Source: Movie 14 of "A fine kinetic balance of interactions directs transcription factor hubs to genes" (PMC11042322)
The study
The authors use live light-sheet imaging, single-molecule tracking and genomics in early fly embryos to ask how local accumulations (hubs) of the transcription factor Zelda form and reach genes, comparing normal Zelda with mutants.

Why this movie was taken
It views Zelda and nascent transcription of one gene, Antp, together. The embryo carries only ZF5, a Zelda whose fifth zinc finger is mutated so that it cannot recognise its usual DNA motifs. Gray is mNeonGreen-ZF5, in nuclei. Magenta (reddish here) is MCP-mCherry, which binds MS2-tagged Antp RNA, so a spot inside a nucleus would mark active transcription; the protein has no nuclear localisation signal, so cytoplasmic background is expected. Single panel, 3D rendering of a lattice light-sheet volume (18.9 µm deep, 0.3 µm steps), about 5.5 s between volumes. Captioned nuclear cycle 12. The clock runs from 0 to 13 min 17.6 s; scale bar 5 µm.

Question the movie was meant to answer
How is mutant Zelda distributed in the nuclei over time, is Antp being transcribed at this stage, and how do the two signals relate in space?

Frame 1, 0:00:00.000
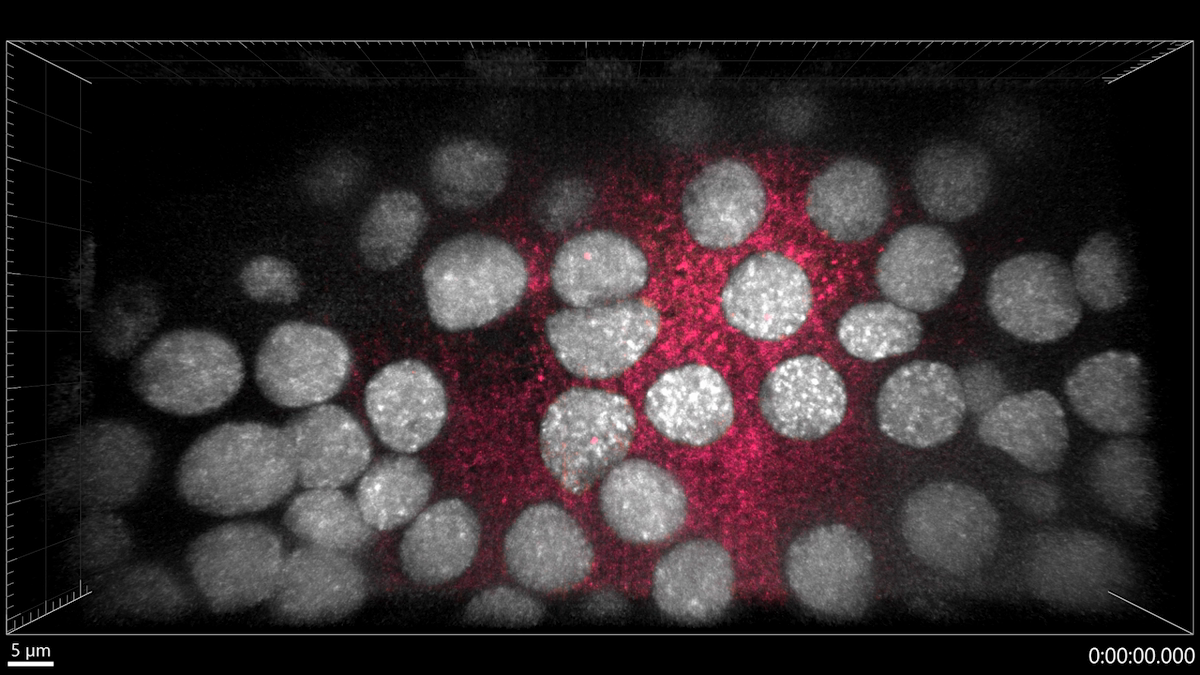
The embryo is a syncytium: its nuclei share one cytoplasm and divide in rapid, nearly synchronous cycles while the zygotic genome switches on. Zelda, a maternally supplied pioneer factor, normally binds its motifs through a zinc-finger cluster, helps open chromatin and gathers in local hubs. Here ZF5 cannot read those motifs, so the movie tests what nuclear organisation persists without normal recognition, and whether Antp still fires. MCP binds the nascent RNA's MS2 loops, marking transcription where it occurs.

The nuclei are in interphase: ZF5 fills smooth-edged nuclei, and MCP is largely excluded from them. ZF5 still enters nuclei and concentrates in many puncta in several of them, while others look smoother, so motif recognition is not required for all clustering. The puncta may reflect residual DNA contacts, protein interactions or compact chromatin; this frame cannot say which.

Two nuclei carry a distinct MCP spot and a third a faint one, consistent with Antp transcription in a minority, though one frame cannot exclude MCP aggregates. No spot clearly sits on a large ZF5 cluster. MCP is visible only centrally, so missing spots elsewhere mean little. Several nuclei abut and vary in size, perhaps from disturbed spacing, perhaps from overlap in depth.

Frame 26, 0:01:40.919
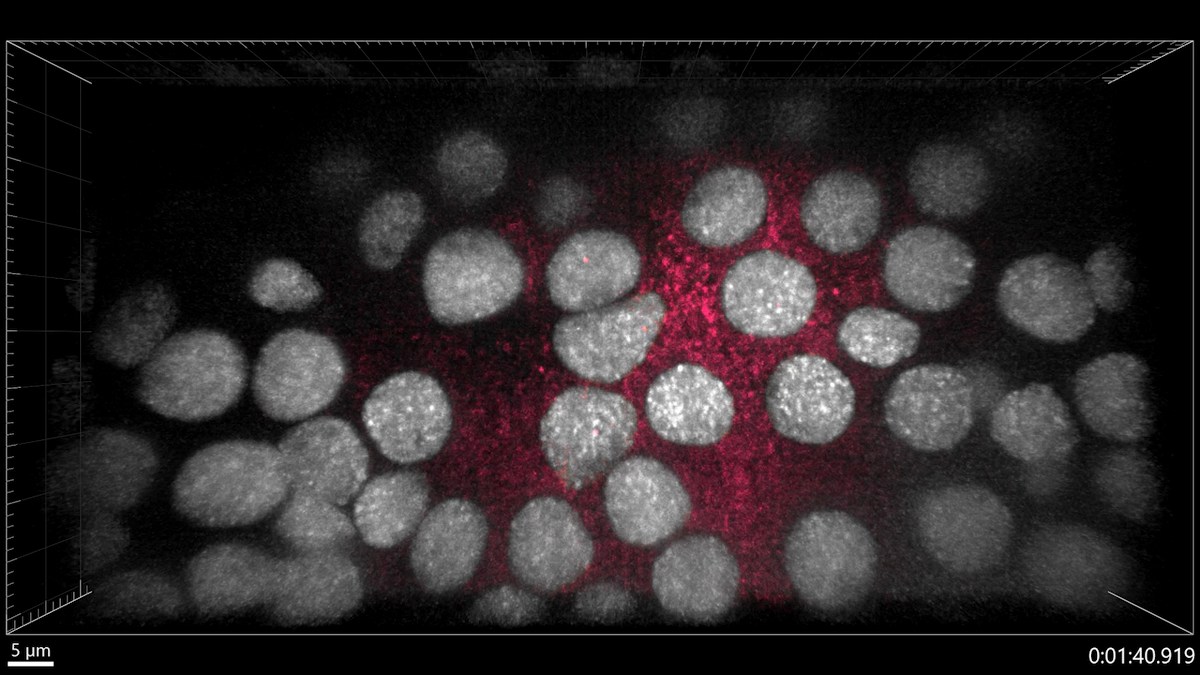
The nuclei stay in interphase for these 100 s: their envelopes remain intact, ZF5 stays nuclear, MCP stays largely outside, and none begins to divide. The useful change is in confidence about Antp. The same three nuclei each keep a single main MCP spot: the oval nucleus above the flat-sided one, the punctate nucleus below it, and, more faintly, the large round nucleus across the cytoplasm. Each spot is present in nearly every volume and stays in roughly the same part of its nucleus while its brightness flickers. That constrained motion is what a chromatin-tethered gene would show, so nascent Antp RNA is now likelier than a drifting MCP aggregate, although a stuck aggregate is not excluded. Two spots are still strong at the end; only the large round nucleus's has weakened, and it has dipped and recovered before.

ZF5 puncta persist in the central nuclei, but their fine arrangement changes between views, probably through exchange, chromatin motion and nuclear rotation; these frames cannot follow individual clusters. No large ZF5 cluster visibly stays with an MCP spot, so sustained Antp signal does not appear to need one, though projection through depth blurs fine distances.

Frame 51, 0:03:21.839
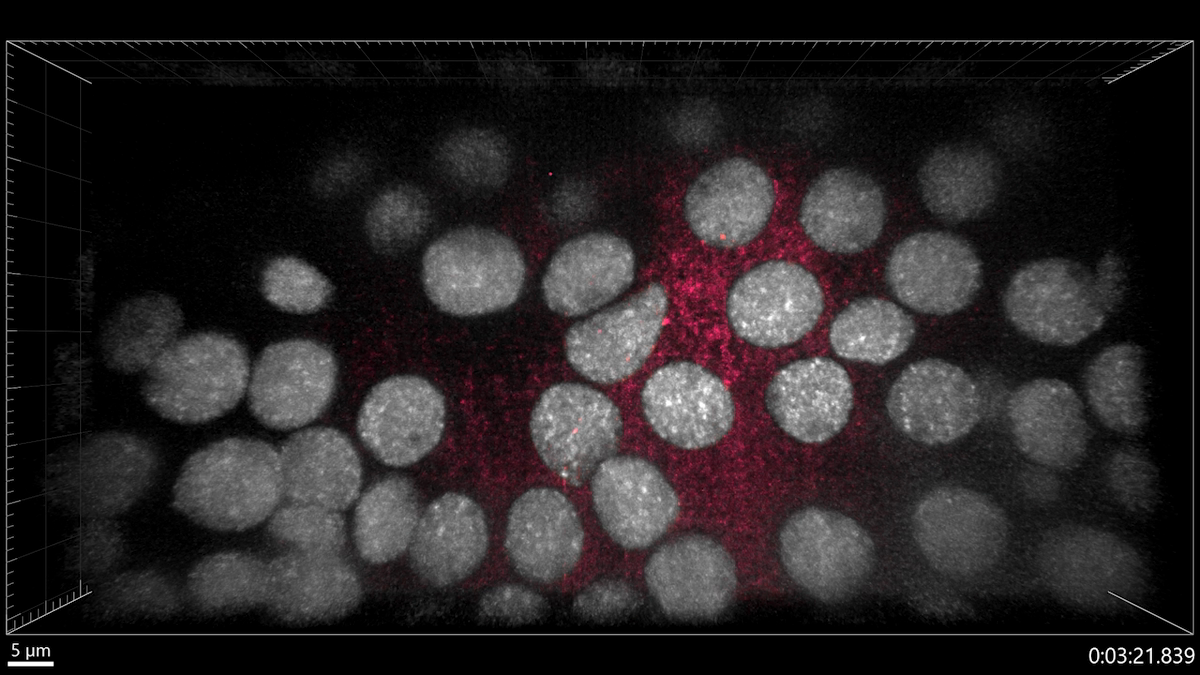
Antp activity now stops in one of the three nuclei: the large round nucleus keeps its MCP spot for about the first 30 s, to 2:13, then shows only faint rim signal. The other two hold theirs in about the same region almost throughout. The spot in the oval nucleus at times looks double, as two sister copies of the gene might, and dims at the end, which could be a pause between transcription bursts.

The wedge-shaped nucleus between them probably joins in. From about 2:15 a small internal spot keeps the same place to the end of the interval, as a tethered locus would. Other spots near its cytoplasm-facing edge shift, and may be MCP particles lying over it or a second allele. Another nucleus has carried a spot at its rim for the last 30 s; it keeps one side, but borders granule-rich cytoplasm, so it could be either.

The nuclei remain in interphase, with intact outlines, nuclear ZF5 and no condensing chromosomes. ZF5 keeps forming puncta in the central nuclei, in changing patterns. The steadiest MCP spot sometimes lies beside bright ZF5, but no lasting pairing is evident.

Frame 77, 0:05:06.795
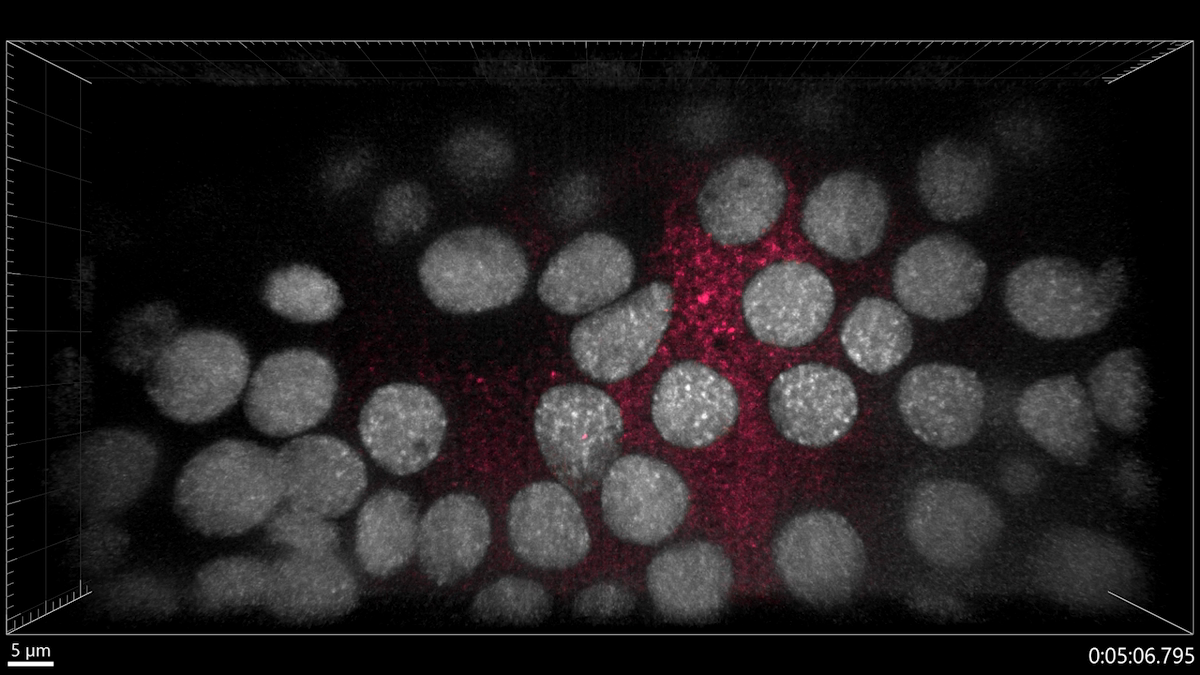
The nuclei remain in interphase, but by the end Antp activity is clear in only one. Its MCP spot keeps the same region of the nucleus in every volume, as expected of RNA repeatedly made at, or retained on, one tethered locus. In the oval nucleus beyond the wedge-shaped one, the dimmed spot recovers within about 10 s and stays for some 50 s, then goes out abruptly at about 4:18 and is absent for the rest of the interval. A switch this quick after minutes of steady signal could be the end of a long burst, though the locus could also have moved in depth. The wedge-shaped nucleus has only weak, shifting spots, then none.

The rim spot in the other nucleus lasts about 50 s more before fading, so brief transcription is plausible. Cytoplasmic MCP granules can be as bright, however, so its edge position leaves doubt.

ZF5 still forms changing puncta in the central nuclei, including the one with steady Antp signal. Clusters and MCP can be neighbours, but no stable overlap is evident, so clustering alone does not predict Antp activity.

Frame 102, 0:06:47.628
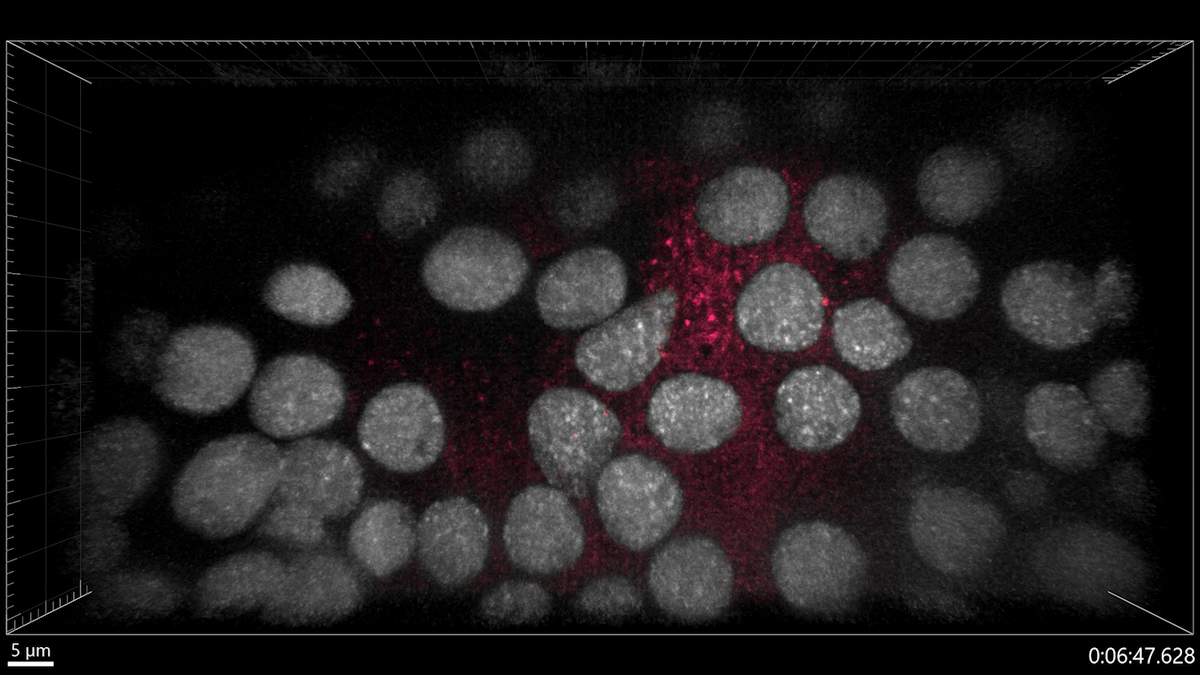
The nuclei remain in interphase, and Antp output looks intermittent rather than lost. The nucleus with the steadiest MCP spot keeps it in the same region, dimming and recovering before ending faint. The oval nucleus beyond the wedge-shaped one, silent for over a minute, regains a spot in two short bouts, at about 16–32 s and 60–80 s into the interval, both in the region where its spot went out. The wedge-shaped nucleus shows brief internal spots between about 50 and 80 s. Neither nucleus keeps a spot to the end. Such returns to one place fit bursts of polymerase initiation at a locus that still can fire. Loci moving through depth could also contribute.

A bright MCP granule ends at the rim of another nucleus, but similar granules lie in the nearby cytoplasm, so it is poor evidence for transcription.

One central nucleus becomes oval and its ZF5 puncta are somewhat less prominent, while its neighbour stays punctate. This is therefore local, perhaps rotation or cytoplasmic forces, not synchronous mitotic entry. The transient MCP spots show no lasting ZF5 partner.

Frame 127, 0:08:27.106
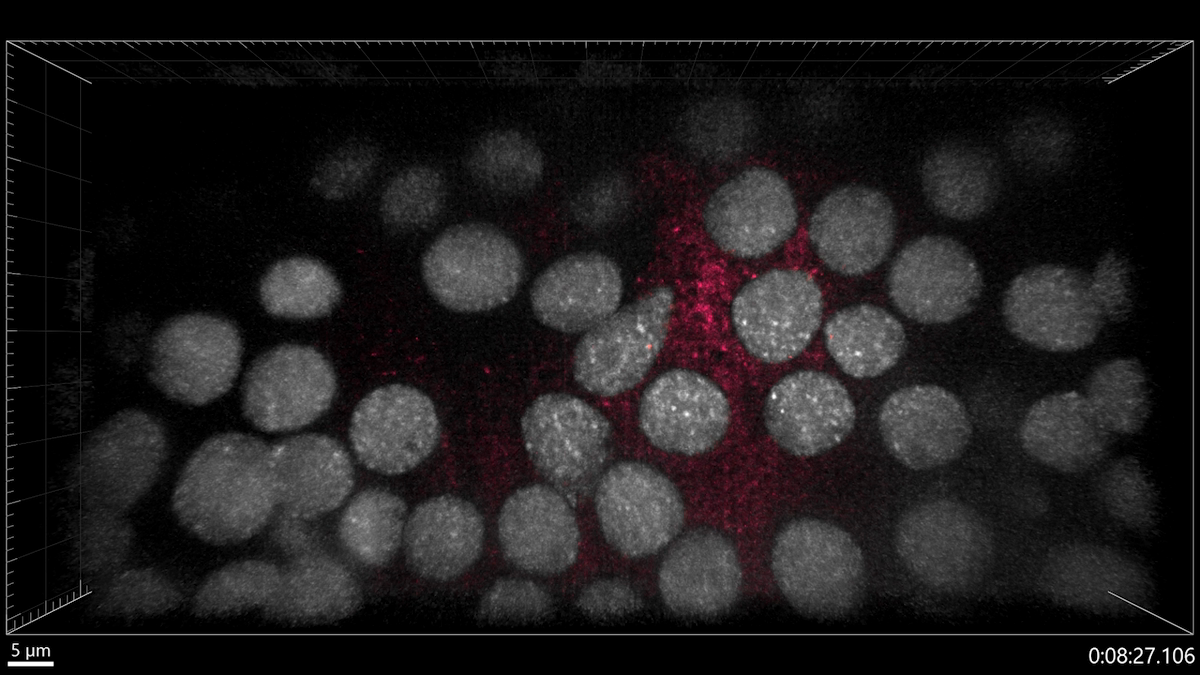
Antp activity passes from one nucleus to another. The nucleus with the steadiest MCP spot, present in almost every volume since the start, loses it at about 7:35 and shows none for the rest of the interval; its outline also shifts, so movement in depth may contribute. The small nucleus beside the large round one gains a spot just inside its outline within about 12 s and keeps it for some 35 s. That spot is lost by about 60 s, then returns on the same side for the last 16 s. A passing cytoplasmic granule would be less likely to reappear this way, so intermittent initiation at one locus is plausible, though its edge position leaves doubt. The wedge-shaped nucleus also ends with a clear internal spot, supporting renewed bursting.

The oval central nucleus rounds up again. Its ZF5 puncta are bright at times, but their prominence rises and falls from one volume to the next even while it is oval, so it need not follow nuclear shape. In the small nucleus, the MCP spot and the brightest ZF5 punctum end well apart, further evidence against obligatory pairing.

All nuclei remain in interphase. In another ZF5 embryo of this study, NC12 interphase lasts about 7.6 min, so this one is already overdue to divide, and the mutation alone does not explain it.

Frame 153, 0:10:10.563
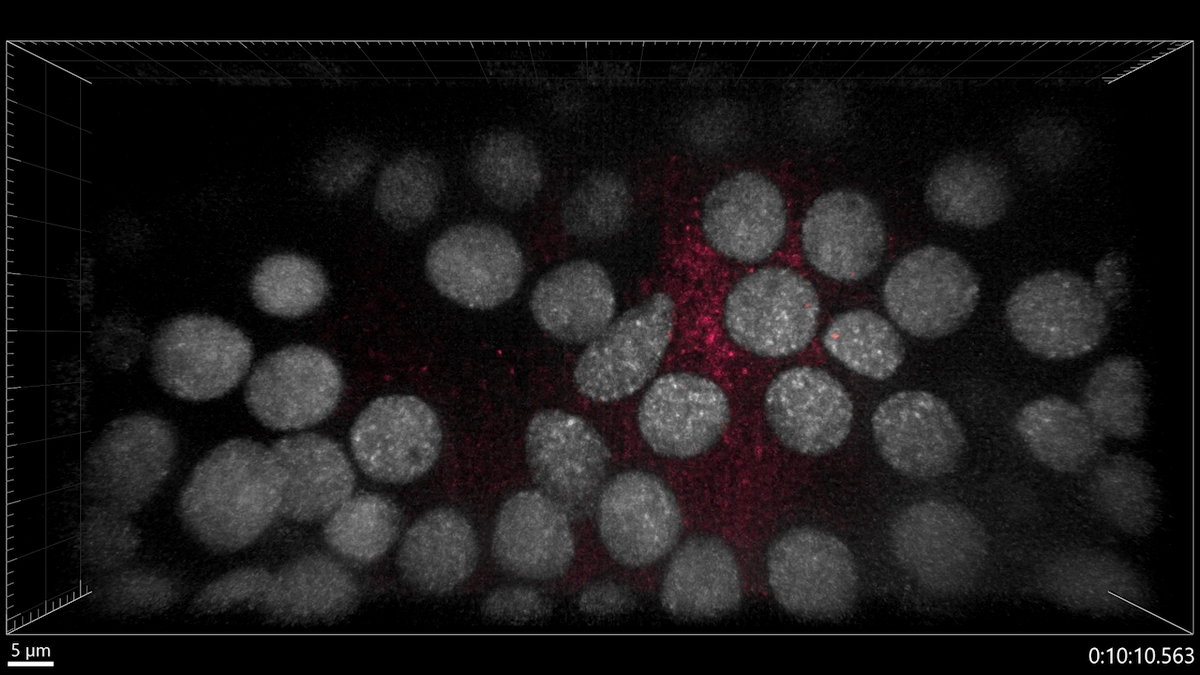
Antp firing still looks intermittent, and the small nucleus now gives the better evidence. Its MCP spot is bright at the rim early on, is lost at about 35 s, is back just inside for the next few seconds, fades to a flicker, and from about 88 s is steady and bright on the same side. Repeated return to one region, now inside the outline, strengthens the case for bursts from one tethered locus over a passing granule, though movement in depth could mimic pauses.

The wedge-shaped nucleus loses its clear internal spot, then shows weak spots at its cytoplasm-facing edge and, briefly, a second deeper inside. These could be two Antp alleles, but the edge signal may be cytoplasmic MCP. The large round nucleus, dark for most of the movie since 2:13, shows a spot again and again at one part of its rim for about 75 s, then one on another side at the end. Two alleles or cytoplasmic granules could both give this. A faint internal spot also starts to appear in the round nucleus touching the wedge-shaped one.

ZF5 puncta keep changing from volume to volume in the central nuclei, with no common loss. Chromosomes have not visibly condensed and ZF5 remains nuclear, so mitosis has not visibly begun.

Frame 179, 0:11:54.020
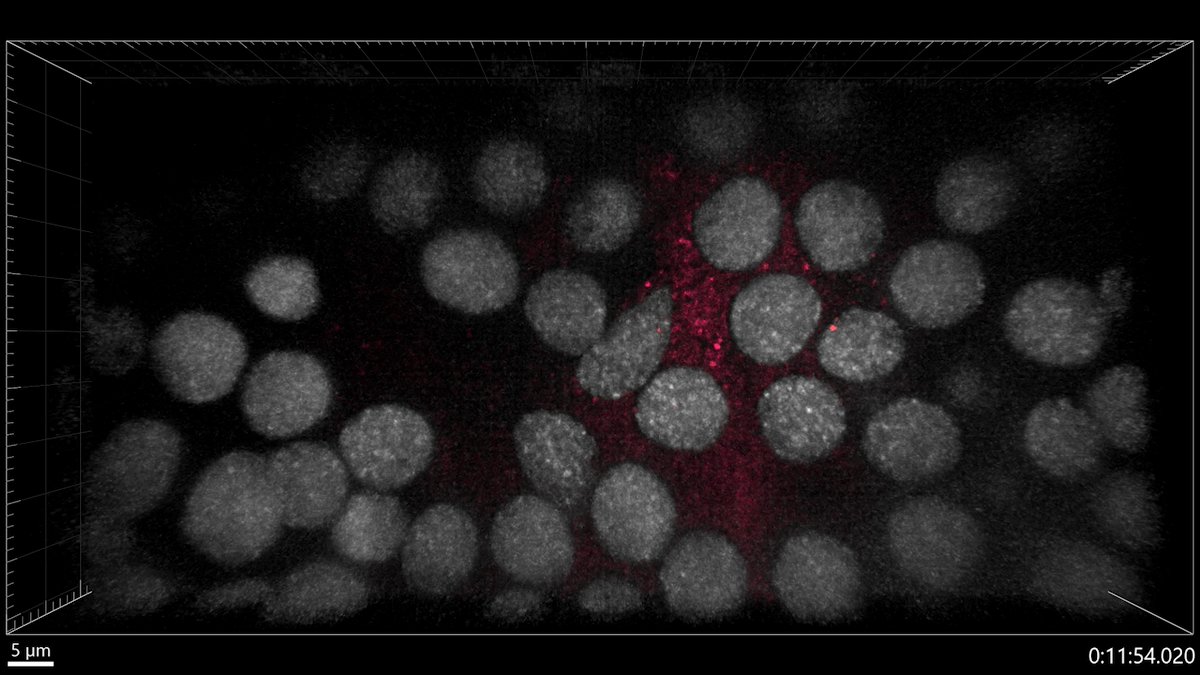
Antp is now probably active in at least two nuclei, and most steadily in the small one. Its MCP spot fades at about 16–24 s, returns brightly within a few seconds, then stays on the same side to the end, moving between the rim and just inside. This favours bursts at a tethered peripheral locus, although a granule stuck to the envelope could still look similar. The round nucleus touching the wedge-shaped one has joined it: a weak spot well inside its outline appears in the first 16 s, returns from about 44 to 64 s, and recurs until the end. Being internal, it is hard to explain by cytoplasmic granules.

The large round nucleus shows a spot near one side in the first 16 s and again at about 40–55 s, then almost nothing. The wedge-shaped nucleus has a spot near its edge at 16 s, later spots near opposite ends, and briefly three. Two Antp alleles, one with separated sister copies, could give three, but the edge spots may be cytoplasmic MCP.

Two neighbouring nuclei end with prominent ZF5 puncta, so bleaching has not erased them. The small nucleus's MCP spot still has no consistent bright ZF5 partner.

ZF5 remains nuclear and no chromosomes visibly condense. Nearly 12 min of interphase far exceeds the 7.6 min of another ZF5 embryo in NC12, so a stalled embryo, cool conditions or uncertain staging become likelier.

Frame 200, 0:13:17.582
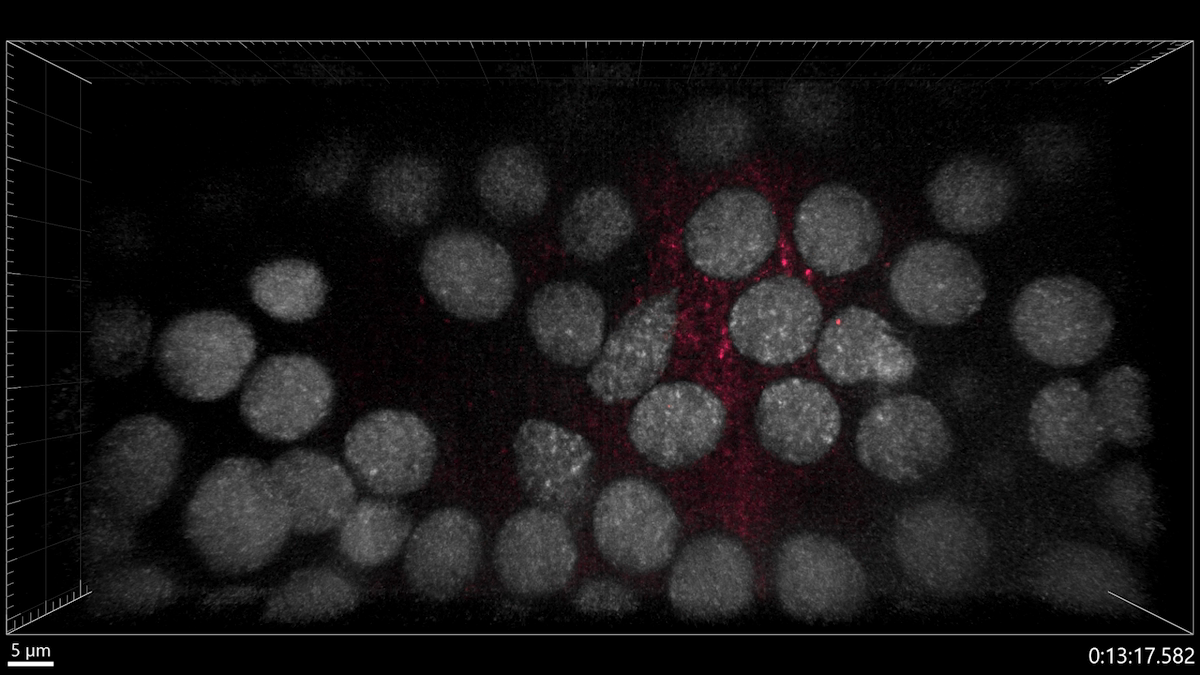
Antp activity stays strongest in the small nucleus through the end. Its MCP spot moves from the rim to clearly inside within 16 s, becomes elongated or double for about 25 s, then shrinks to a weaker single focus that lasts to the end. Separated sister copies or two nearby alleles could produce the doublet, and its position inside the outline further weakens the stuck-granule reading. The round nucleus touching the wedge-shaped one, already flickering, now has its clearest bout: its internal spot is seen in every volume for the first 40 s, then is lost, with only traces afterwards. At 28 s that spot lies against a bright ZF5 punctum, but the pairing does not last.

From about 45–50 s, a ZF5-bright lobe appears over the small nucleus's far side and finally bulges beyond it. Another nucleus drifting into overlap is likeliest, though local deformation is possible.

ZF5 remains nuclear and punctate, with no visible chromosome condensation. The movie therefore ends in interphase after more than 13 min, unusually long for NC12. The clearest round nuclei have grown by only about 15% or less in area since the start, so they had probably finished interphase growth and then stalled.

